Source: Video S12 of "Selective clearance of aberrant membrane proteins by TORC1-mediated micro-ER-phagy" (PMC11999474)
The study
The authors express misfolded or excess membrane proteins in budding yeast and test how growth conditions, stresses and mutations affect what happens to them. Rapamycin, which inhibits TORC1, is used to mimic nutritional stress.

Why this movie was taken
It is a close-up, fast-acquisition view of living doa10Δ atg1Δ cells about 30 min after adding rapamycin (200 nM). These cells lack the ERAD ubiquitin ligase Doa10 and the core macro-autophagy protein Atg1. Green is Deg1-Vma12-GFP, a degron-containing ER membrane protein used as a model misfolded protein. Magenta is CMAC, a dye that labels the lumen of the vacuole (the yeast lysosome). Images are 3D confocal stacks, 0.25 µm per optical section, one stack every 3.7 s; the printed clock runs from 0 s (frame 6) to 7.4 s (frame 8). The file has many more frames than time points, so each time point is probably held or shown as a 3D view; the green or magenta channel may be switched on and off. Scale bar 2 µm.

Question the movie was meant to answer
Where is the GFP-labelled protein relative to the vacuole lumen at each time point, and does the arrangement change?

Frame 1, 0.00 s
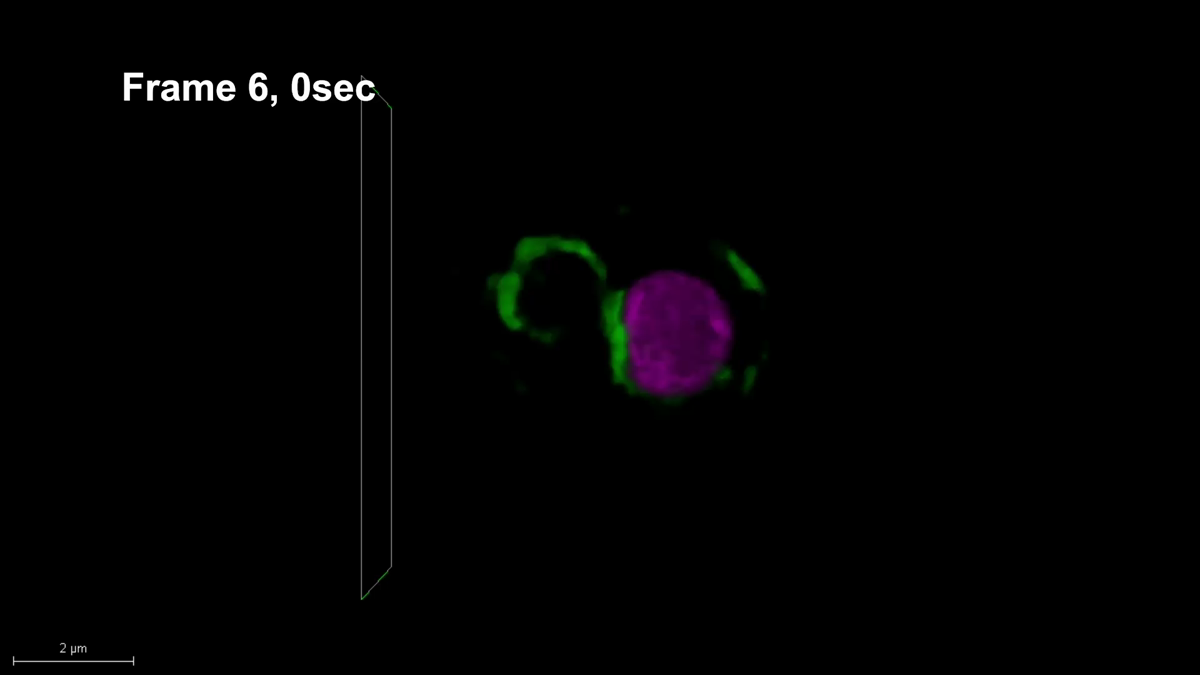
This budding yeast cell is holding a misfolded membrane protein in its ER while two of the usual ways of disposing of it are disabled. Deg1-Vma12-GFP carries a degron that Doa10 normally ubiquitinates, so that the protein is extracted from the membrane and degraded by the proteasome. Without Doa10 it is expected to persist, and without Atg1 autophagosomes cannot carry ER to the vacuole. Rapamycin, by inhibiting TORC1, mimics starvation, which in other yeast work promotes vacuolar turnover of ER. The experiment therefore asks whether the vacuole can take in ER membrane directly, by microautophagy, in which its own membrane would fold around the cargo.

About 30 min into rapamycin, the GFP protein is still in ER-like membranes. It outlines an incomplete ring just under 2 µm across, probably the nuclear envelope, and short strips beyond the vacuole that are probably cortical ER. A further strip lies flush against the nucleus-facing side of the round, CMAC-filled vacuole, with fainter patches along its lower margin. No clear GFP lies within the lumen in this view, so the ER is closely apposed to the vacuole but not visibly internalised. Such apposition could precede uptake or be an ordinary ER–vacuole contact; light microscopy cannot resolve the membranes between them.

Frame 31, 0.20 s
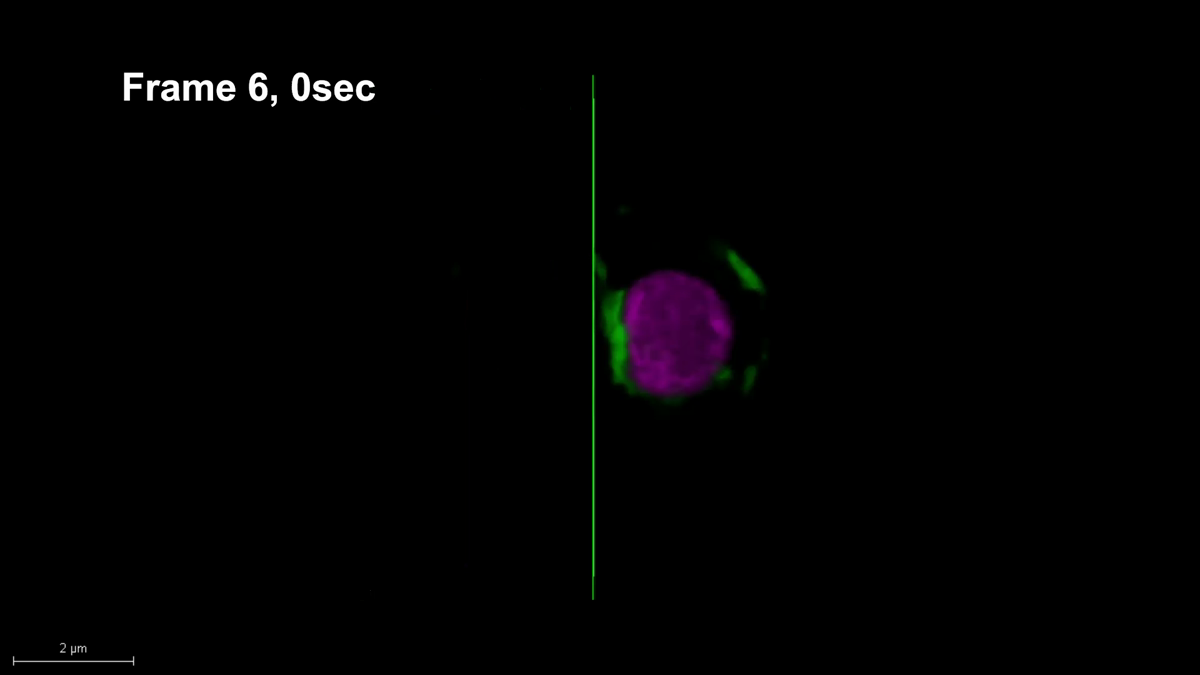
The cell itself has not changed: the clock still reads 0 s, and the nuclear-envelope ring disappears only because a cutting plane is sweeping through the same 3D stack. Its loss is therefore not ER breakdown or uptake of Deg1-Vma12-GFP by the vacuole.

With most of the ring cut away, the remaining tip of its arc ends close to the upper end of the ER strip lying against the vacuole. The strip could therefore be the part of the nuclear envelope that faces the vacuole, or ER joined to it, rather than a separate fragment. The distinction matters in this mutant. In other yeast work, nucleus–vacuole junctions can host microautophagy of nuclear envelope, but that route depends on the core autophagy machinery (PMC7352367), which lacks Atg1 here, whereas vacuolar uptake of other ER can proceed without it (PMC4163648). This view cannot show which membrane it is. No GFP shows over the CMAC-filled lumen, although the rendered dye could hide some inside.

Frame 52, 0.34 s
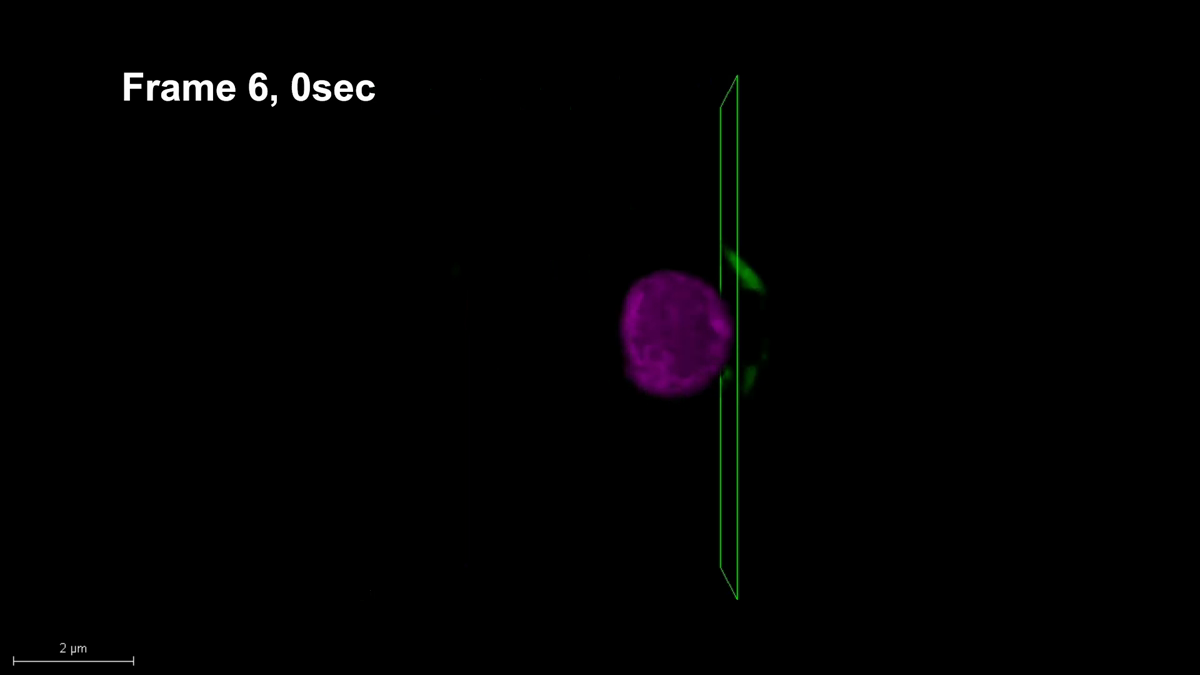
The vacuole and ER are still those of the same 0 s stack, so Deg1-Vma12-GFP has not been degraded or moved. The advancing plane clips only the GFP signal: it removes the juxtavacuolar strip, then the patches along the lower margin, while the CMAC-filled lumen stays whole, so the rendered dye could still hide GFP inside.

With the ER strip cut away, the vacuole's nucleus-facing surface is exposed as a continuous, gently curved margin, with no obvious deep indentation in this view. At this moment, the ER therefore appears to lie along the vacuole rather than in a large visible pocket, although a small or hidden invagination remains possible. CMAC is mottled near the lower nucleus-facing side, but that unevenness alone does not identify internalised membrane. The probable cortical ER beyond the vacuole remains mostly unclipped.

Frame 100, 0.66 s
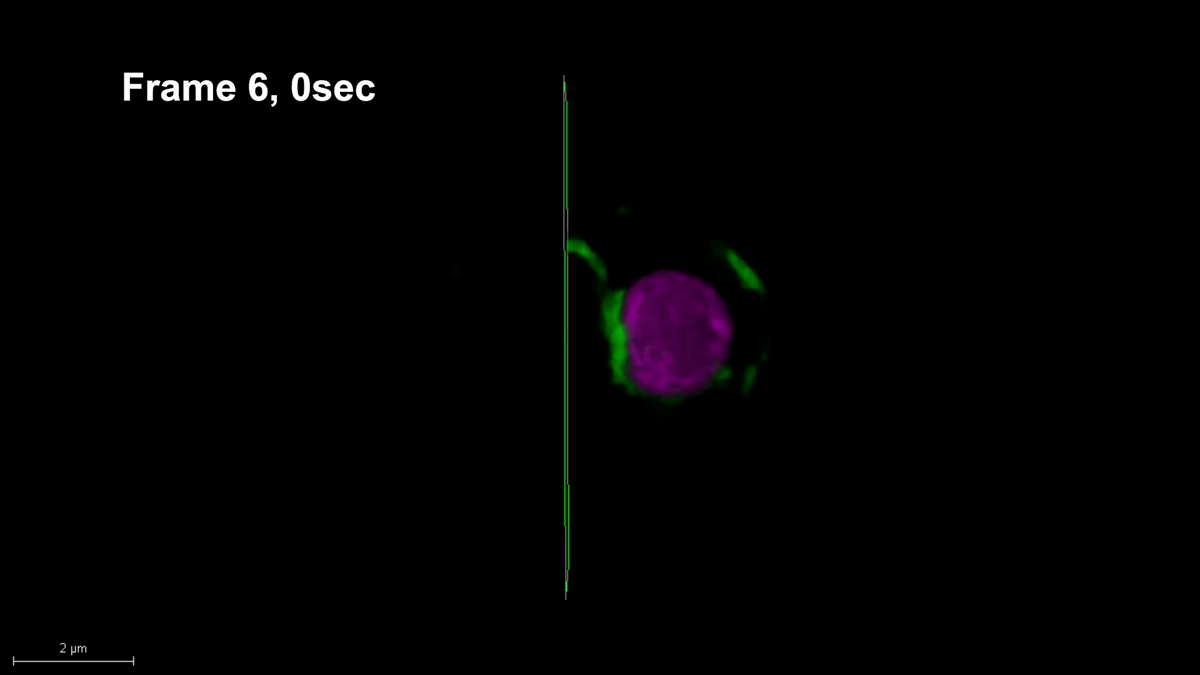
The cell is still at its 0 s state. Deg1-Vma12-GFP has neither been made nor moved here; the cutting plane has simply reversed and is restoring the clipped GFP signal, first the probable cortical ER, then the patches along the vacuole's lower margin and the juxtavacuolar strip.

The restored view strengthens the link between the strip and the nuclear envelope: the arc runs down and narrows into the strip's upper end with little or no visible gap. The strip follows the vacuole's flank for roughly 1.7 µm and looks broader and brighter than the arc. That could mean a membrane sheet seen partly face-on, stacked ER, or more Deg1-Vma12-GFP at this contact; the rendering cannot separate these.

While the GFP was entirely cut away, the CMAC-filled lumen kept a smooth outline of about 2.1 by 1.8 µm. Its flattest stretch is the flank where the ER strip lies, so ER contact and a flattened vacuolar surface already coincide, with no large invagination evident in profile. GFP again appears only around the vacuole, although the opaque CMAC could still conceal some inside.

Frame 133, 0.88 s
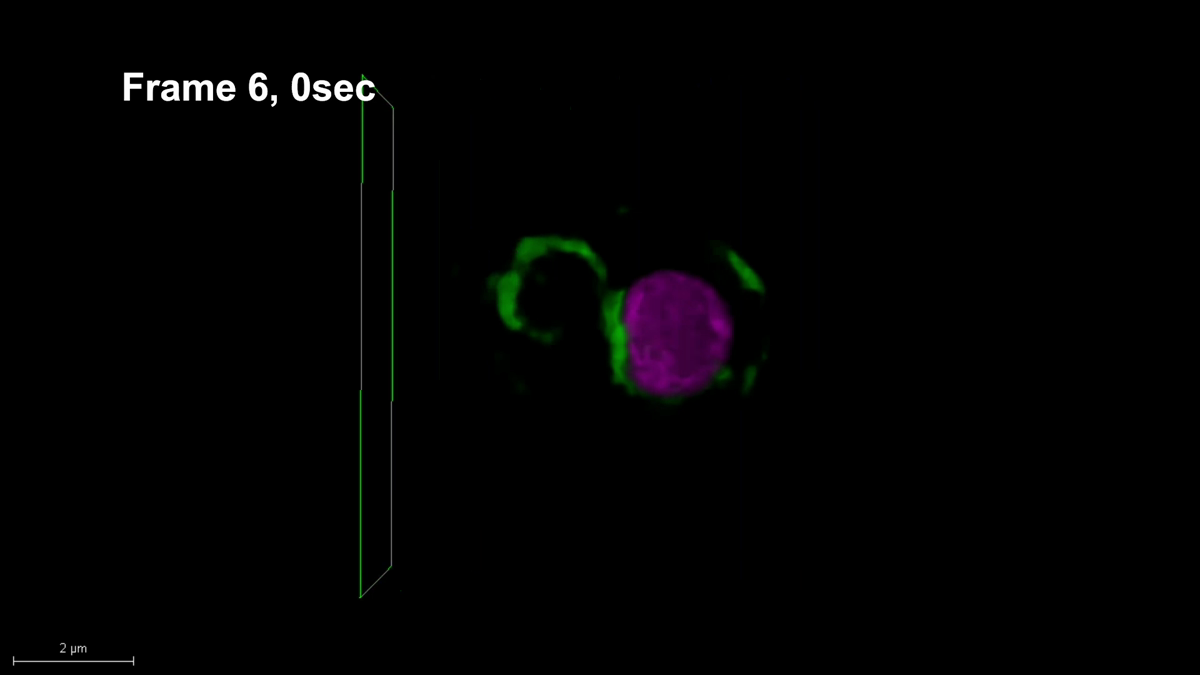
The cell is still in its 0 s state, and Deg1-Vma12-GFP has not re-formed a ring. The cutting plane has withdrawn past the nuclear side, so the same membranes seen at the start are back in view. The loss and return of GFP during this sweep therefore report no degradation or vacuolar uptake.

With the whole arrangement visible, the probable nuclear envelope is open on its lower, vacuole-facing side, with a gap of about 1 µm between its faint lower end and the juxtavacuolar strip. Nuclear envelope there may be too dim to render or outside the displayed volume; a true break is not needed to explain the gap. The strip also runs nearly 1 µm past the ring's lower end, so its lower part may be ER spreading along the vacuole rather than nuclear envelope, which qualifies my earlier reading. A small outward bulge on the ring's far side could be where peripheral ER joins the envelope. GFP is still seen only outside the CMAC-filled lumen.

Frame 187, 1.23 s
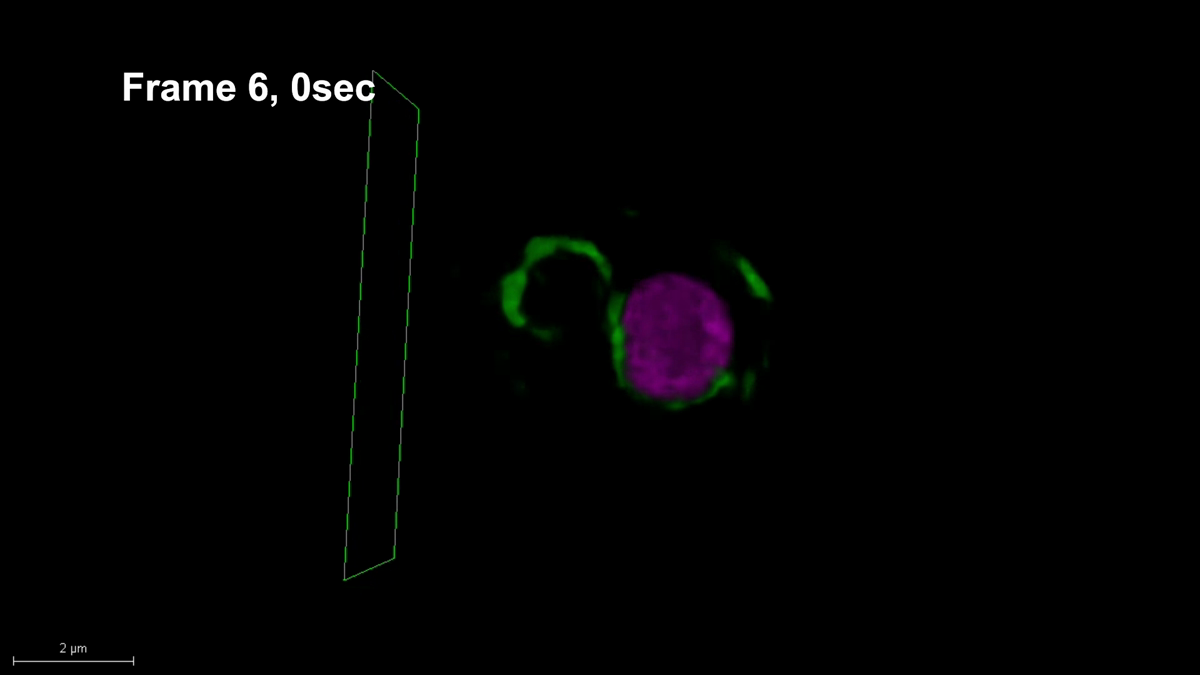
The cell is still in its 0 s state; the whole stack is being turned, so nothing here reports movement of Deg1-Vma12-GFP. The new angle shows that ER hugs more of the vacuole than it first seemed to. What I called separate patches along the lower margin now join into a thin, nearly continuous layer, running from the juxtavacuolar strip under the vacuole to its far side and following roughly half of its outline.

The strip itself narrows to about two-thirds of its former width as the view turns, from about 0.33 to 0.23 µm. A thin sheet pressed against the vacuole and coming closer to edge-on would do this, and so would a thicker stack that slips partly behind the rendered vacuole. The final width is near the resolution limit, so a sheet is likely but not established. Such a cup could be an early stage of microautophagic uptake or simply an extended contact. GFP still appears only outside the CMAC-filled lumen, and the nuclear-envelope ring remains open below.

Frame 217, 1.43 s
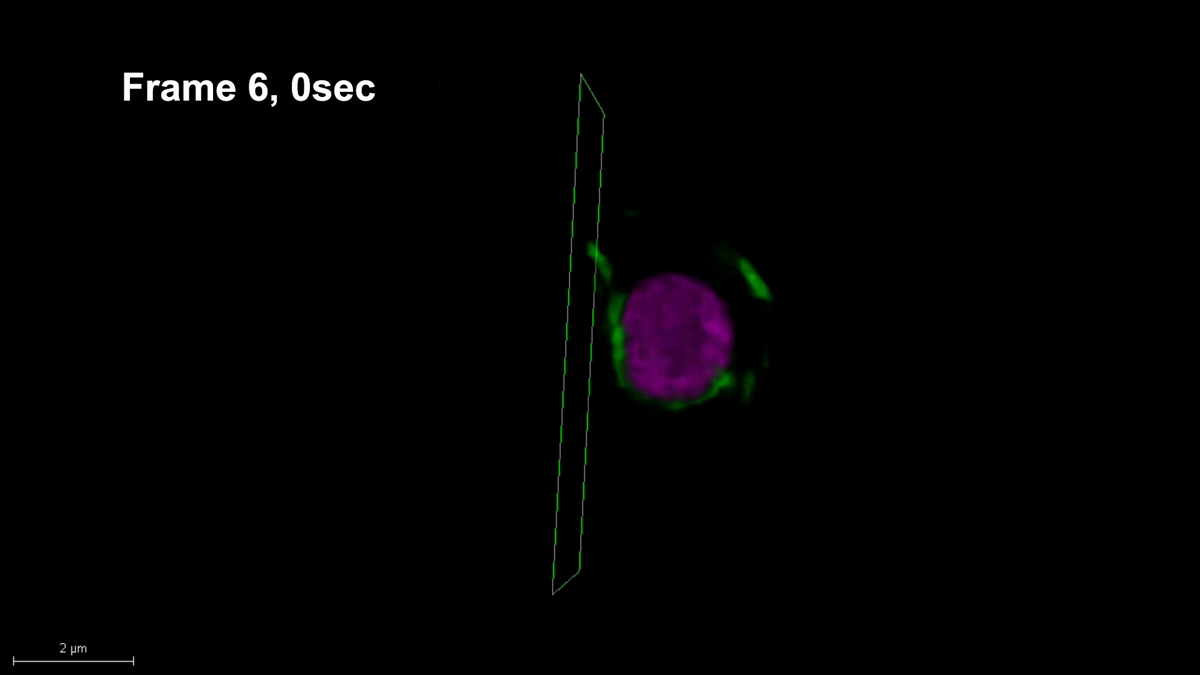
The cell remains in its 0 s state: a second sweep of the cutting plane, now from the turned angle, removes most of the nuclear-envelope ring from its far side toward the vacuole. Deg1-Vma12-GFP has not left the nuclear envelope, and the strip, the layer under the vacuole and the probable cortical ER are unchanged.

The surviving end of the arc descends to the strip's upper end, as it did before the view was turned, so their closeness is unlikely to be a chance overlap from one viewpoint. The arc dims just where they meet, however, so membrane continuity is likely but unproven. As the ring is cut back, no hidden GFP appears between its lower end and the strip, so the gap is probably dim or undisplayed envelope rather than membrane masked from view.

The CMAC-filled lumen is still whole, with GFP seen only around it; its interior remains untested.

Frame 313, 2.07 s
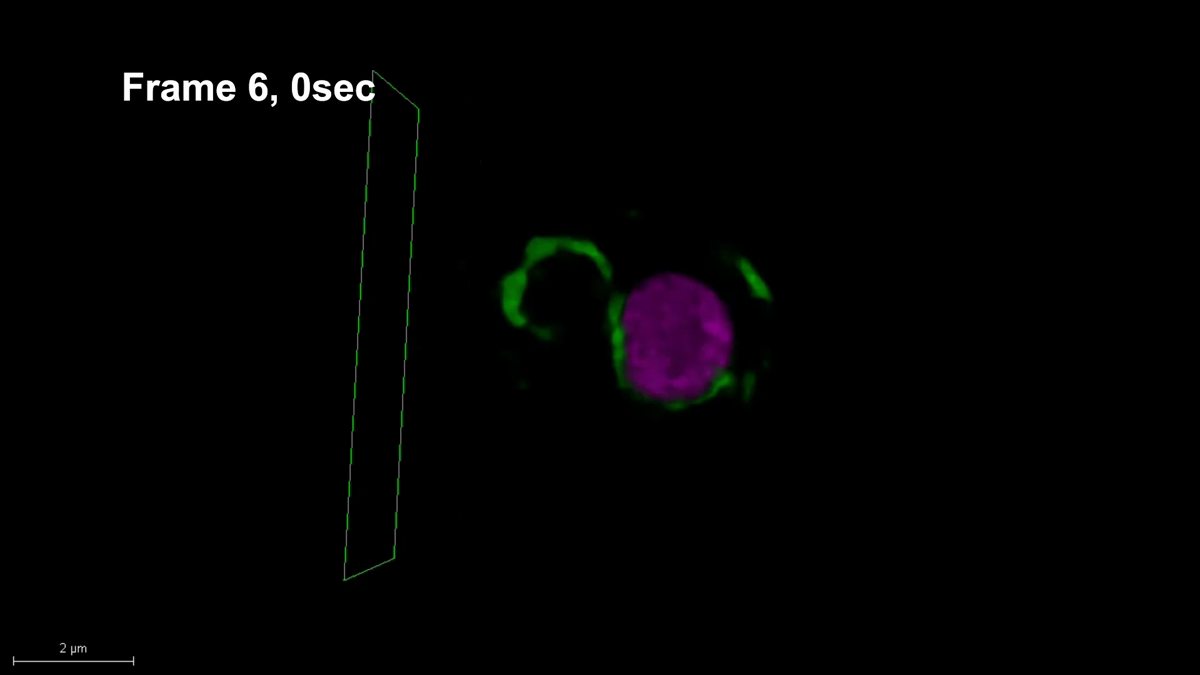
The cell is still in its 0 s state: the cutting plane sweeps past the vacuole until all Deg1-Vma12-GFP is removed, then withdraws. The juxtavacuolar strip, the layer beneath the vacuole, the probable cortical ER and the nuclear-envelope ring all return in the same places, so no uptake or degradation is shown.

With the ER cut away, the CMAC-filled lumen keeps a rounded outline from this second angle too, slightly flattened where the strip lay. The vacuole and ER may therefore be meeting along a broad, shallow contact; no deep fold of vacuolar membrane is evident in profile. Beneath the GFP patch that overlaps the vacuole's lower far edge, the lumen also shows no obvious notch, so this patch probably lies against the surface rather than inside. The CMAC itself was never cut, so a narrow invagination or an enclosed GFP-positive body remains possible.

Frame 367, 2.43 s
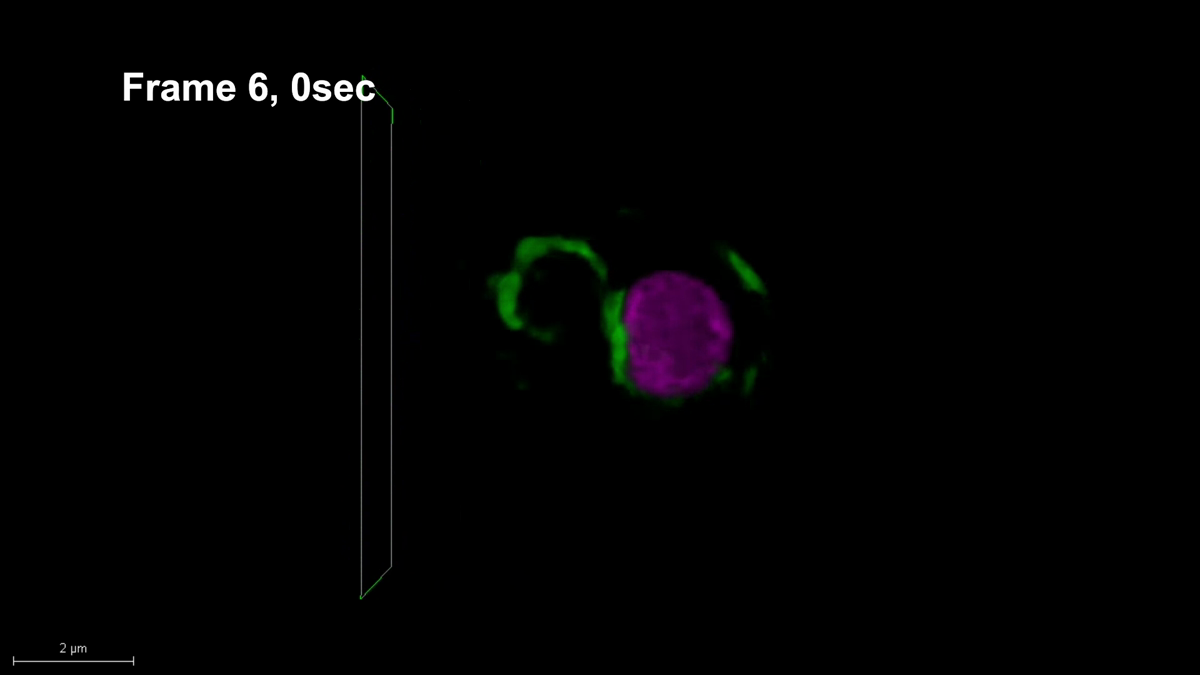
The cell is still in its 0 s state, and the view is turning back toward its first angle, so Deg1-Vma12-GFP has not moved or been degraded.

As the view turns, the ER layer beneath the vacuole and the patch at its lower far edge slip largely behind the CMAC-filled lumen, while the juxtavacuolar strip broadens again. The layer therefore probably runs along the vacuole's deeper surface, and the strip's reversible change in width supports a curved ER sheet wrapping one side. Because rendered CMAC clearly hides this GFP, its absence from the lumen in any one view is weak evidence against uptake.

The arc's end stays close to the strip's upper end, keeping a nuclear-envelope connection plausible. The mottled CMAC near the lower nucleus-facing side reappears only as the angle changes; it could be a surface irregularity or rendering texture, and no GFP marks it as internalised ER.

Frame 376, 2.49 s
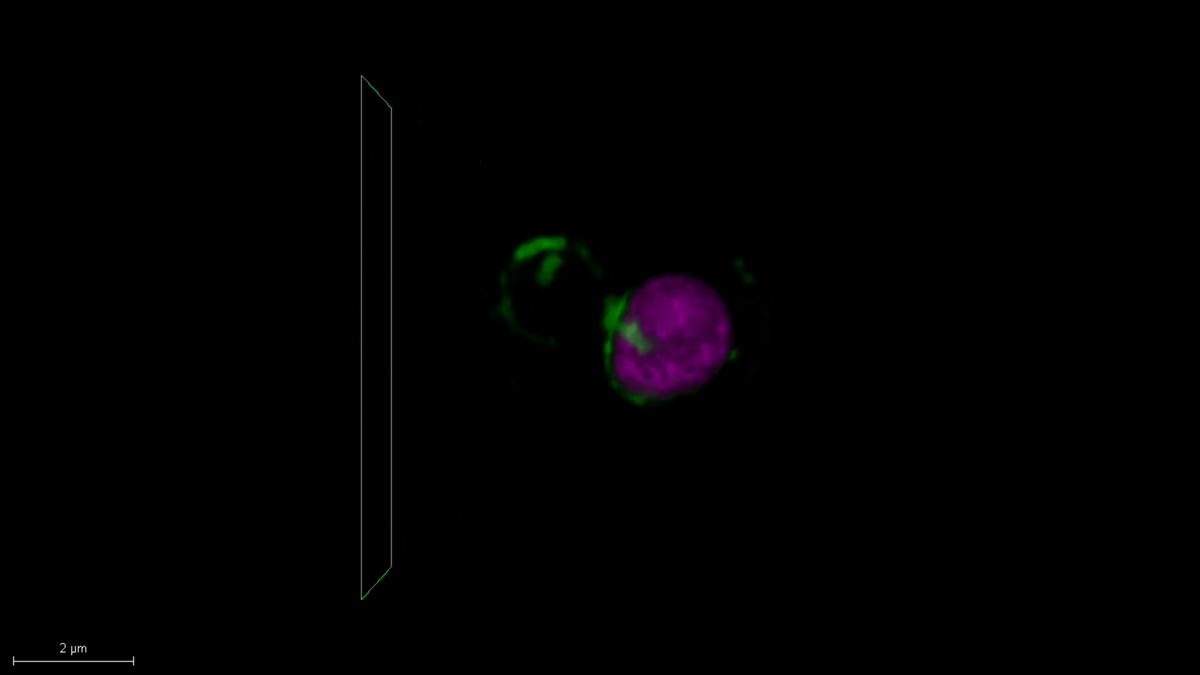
The arrangement of ER and vacuole now differs for the first time: Deg1-Vma12-GFP extends from the juxtavacuolar strip across the vacuole's nucleus-facing edge, as a tapering projection about 0.7 µm long. The viewing frame is unchanged and the clock is missing, so this is probably the next stack, at about 3.7 s, rather than another rotation.

The projection overlaps the CMAC signal and starts at the ER strip, as expected if vacuolar membrane were folding inward around ER still attached outside. ER lying over the vacuole's near surface would look similar, so uptake remains unproven.

Much else has changed in the same step. The vacuole looks more egg-shaped, its upper nucleus-facing shoulder drawn in and its lower nucleus-facing side fuller, and its CMAC mottling is different. The nuclear-envelope ring has lost about half its displayed GFP, a short GFP bar appears within its outline, and cortical ER has nearly vanished. ER movement or a shift in the sampled depth is likelier than degradation within seconds, and a depth shift could also have brought ER over the vacuole's near surface into view.

